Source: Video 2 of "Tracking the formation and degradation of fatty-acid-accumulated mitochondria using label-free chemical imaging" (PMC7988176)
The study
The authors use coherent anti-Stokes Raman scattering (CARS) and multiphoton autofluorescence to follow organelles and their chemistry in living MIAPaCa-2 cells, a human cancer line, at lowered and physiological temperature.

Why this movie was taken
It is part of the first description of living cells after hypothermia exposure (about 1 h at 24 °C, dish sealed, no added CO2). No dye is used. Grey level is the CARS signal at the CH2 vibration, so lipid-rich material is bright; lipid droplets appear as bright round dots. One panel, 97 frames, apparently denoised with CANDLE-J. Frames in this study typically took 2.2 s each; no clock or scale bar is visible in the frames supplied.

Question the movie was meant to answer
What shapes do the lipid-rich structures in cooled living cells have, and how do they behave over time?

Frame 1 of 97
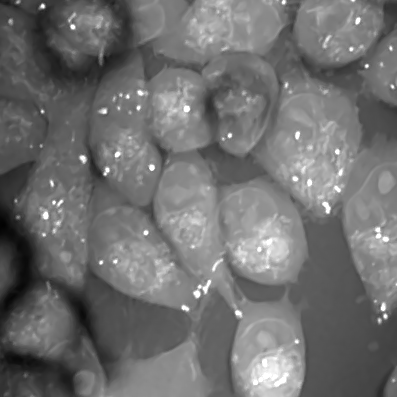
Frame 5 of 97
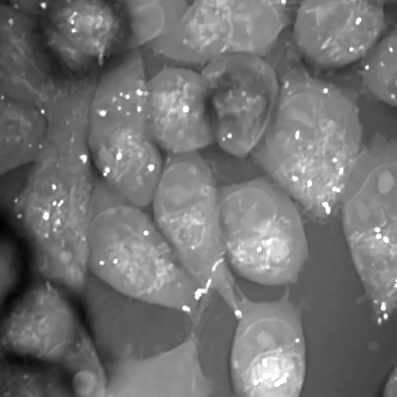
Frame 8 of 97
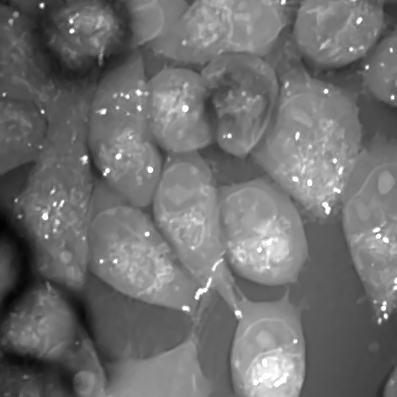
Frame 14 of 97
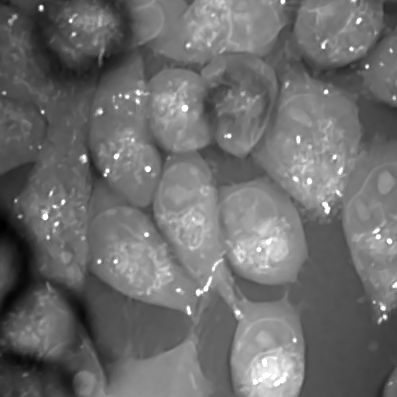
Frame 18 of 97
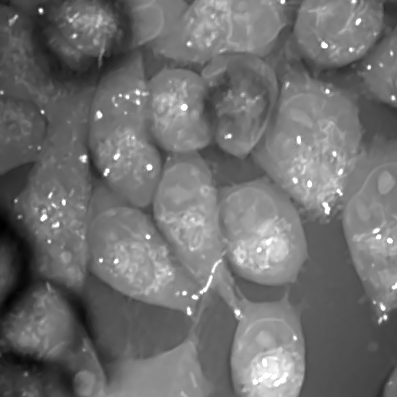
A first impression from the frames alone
A thread-like organelle network becomes granular in one cell while the neighbour's stays thread-like. Seen: in frames 1-25 this meshwork shows curved threads spreading between the droplets. From about frame 40, and clearly by 80-97, it looks more granular and is gathered as a cap beside a smoother area. The narrow cell still shows threads and loops at frames 83-97. The notes describe local regrouping but no net change in form. Established: mitochondria can fragment within minutes under stress, and ER can also rearrange. Inference: this may be cell-specific fragmentation during cold, sealed-dish or laser exposure. A slow change of focus or nuclear rotation could also expose a different slice.

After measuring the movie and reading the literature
One cell's lipid-bright network becomes less thread-like
In one of seven cells measured in a single recording, the bright network near the nucleus drew in from its edges and looked shorter and rounder over about three and a half minutes while the narrow neighbour's stayed thread-like, but a single optical slice cannot tell breakage from threads moving out of view.

The test that would decide this, a z-stack with mitochondrial and ER labels, cannot be run here, and no other movie gives a replicate. What follows concerns 1 of 7 cells in one recording.

The claim is that one cell's perinuclear network turns granular and gathers into a cap while the narrow neighbour's stays thread-like. The reader's close-up is missing, so the cell had to be inferred. In the lower-left cell the claim fails: threads are plain at frames 90-97, roundness is flat, coherence rises and the network does not contract.

The upper-left cell fits better. Curved threads lie between its droplets early; later, shorter and rounder pieces sit in a dome above a smooth zone. In the undenoised movie the aspect of its pieces rises from 0.39 to about 0.5, while the narrow cell's falls from 0.44 to 0.35 (the denoised fall there is small). A fixed threshold agrees. Texture drains from two margins and holds in the middle. The seen change is therefore partly real, starts earlier than stated and is not made by denoising.

Fragmentation is not shown. Synthetic fragmentation raises aspect, lowers coherence and shortens skeletons in this cell. In the real cell aspect rises, but coherence dips and recovers, skeleton length does not change significantly and piece count does not clearly rise. In frames 22-56 threads shift and fade rather than break. Ridge area and fine contrast fall slightly, as when threads leave the slice. Piece area also falls, not significantly, in three other cells. Whole-field defocus is unlikely, since droplets stay sharp and drift is under a pixel.

My reading is rearrangement in depth (about 60%), then chance selection among remodelling cells (20%), true shortening or fission (15%) and focus or signal loss (5%). Successive frames are strongly correlated and the p values are uncorrected.

The organelle is not identified. The paper's labelled images show perinuclear mitochondria, but ER is not excluded here. The paper follows a few bright rods, with fission and fusion at 24 C and dots after rewarming; I found no treatment of this meshwork. The nearest outside paper I opened saw cold-induced fission after 3 h at 4 C and below 21 C. Fission-free shortening after uncoupling is known to me from an abstract only.

The other movies are two versions of this field and three of another cell with too faint a meshwork. Interest is low: one cell, one slice, a modest change.

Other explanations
1. True shortening or fragmentation of mitochondria in this cell (about 15%). For: raw aspect rises like 0.6 mixing in the synthetic test; smaller pieces. Against: no clear rise in count, skeleton length and coherence do not follow the synthetic pattern, no breaking thread followed, and no mitochondrial or ER label. 
2. Chance selection from continuously remodelling textures (about 20%). For: 1 of 7 cells, many measures, few independent time blocks; the 'top' cell has a similar denoised rise (0.412 to 0.487) with rho 0.08, and three other cells lose piece area as much. Against: several roundness measures agree and the margins visibly empty. 
3. Slow loss of focus or signal (about 5%). For: mean signal falls 6.5% here, fine contrast slightly. Against: mean falls 2-6% in the other six cells too, and a mild synthetic blur cut fine contrast by about a quarter in the two cells tested, far more than seen here. 
4. CANDLE-J artefact: excluded as the cause, since raw averages show the change. 
Cold, sealed dish and laser as causes: untestable here.

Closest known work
Nearest opened outside the source: PMC8802553 (passages only): cold-induced mitochondrial fission in porcine endothelial cells, after 3 h at 4 C and at temperatures below 21 C, with donuts and blobs, reversible on rewarming. Same: cold and network shape. Different: colder, longer, labelled, cell type. 
PMC7988176 (source, opened): individual lipid-rich rods undergo fission/fusion at 24 C and become dots on rewarming. Same conditions; different structures and cell. 
Not opened, abstract openings only: PMC5762872 (uncoupled mitochondria shorten to globules without fission; drug-induced), PMC11853634 (phototoxic pearl-necklace mitochondria in fibroblasts), PMC5686174 and PMC11235264 (cold and rewarming change mitochondrial form). 
Left as new: only an unlabelled change of apparent thread shape in one cell beside an unchanged neighbour, with no mechanism.

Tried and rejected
Lower-left cell as target: measured whole and in two sub-regions; no conversion, though its cap half has a weak aspect rise (raw 0.45 to 0.50, rho 0.34). Hessian blobness did not respond to synthetic fragmentation, so no negative is drawn from it. Skeleton length responded in the upper-left cell but was erratic at partial mixing in the lower-left and narrow cells. Round cell (268,247): skeleton length falls (58.7 to 28) but aspect does not rise and its loops and patches persist. Raw and denoised frames correlate at 0.997-0.998 after smoothing, so MOESM2 is the raw recording. Dish-wide dimming does not explain opposite raw aspect changes in two neighbours. First script failed on a library argument and was rerun.

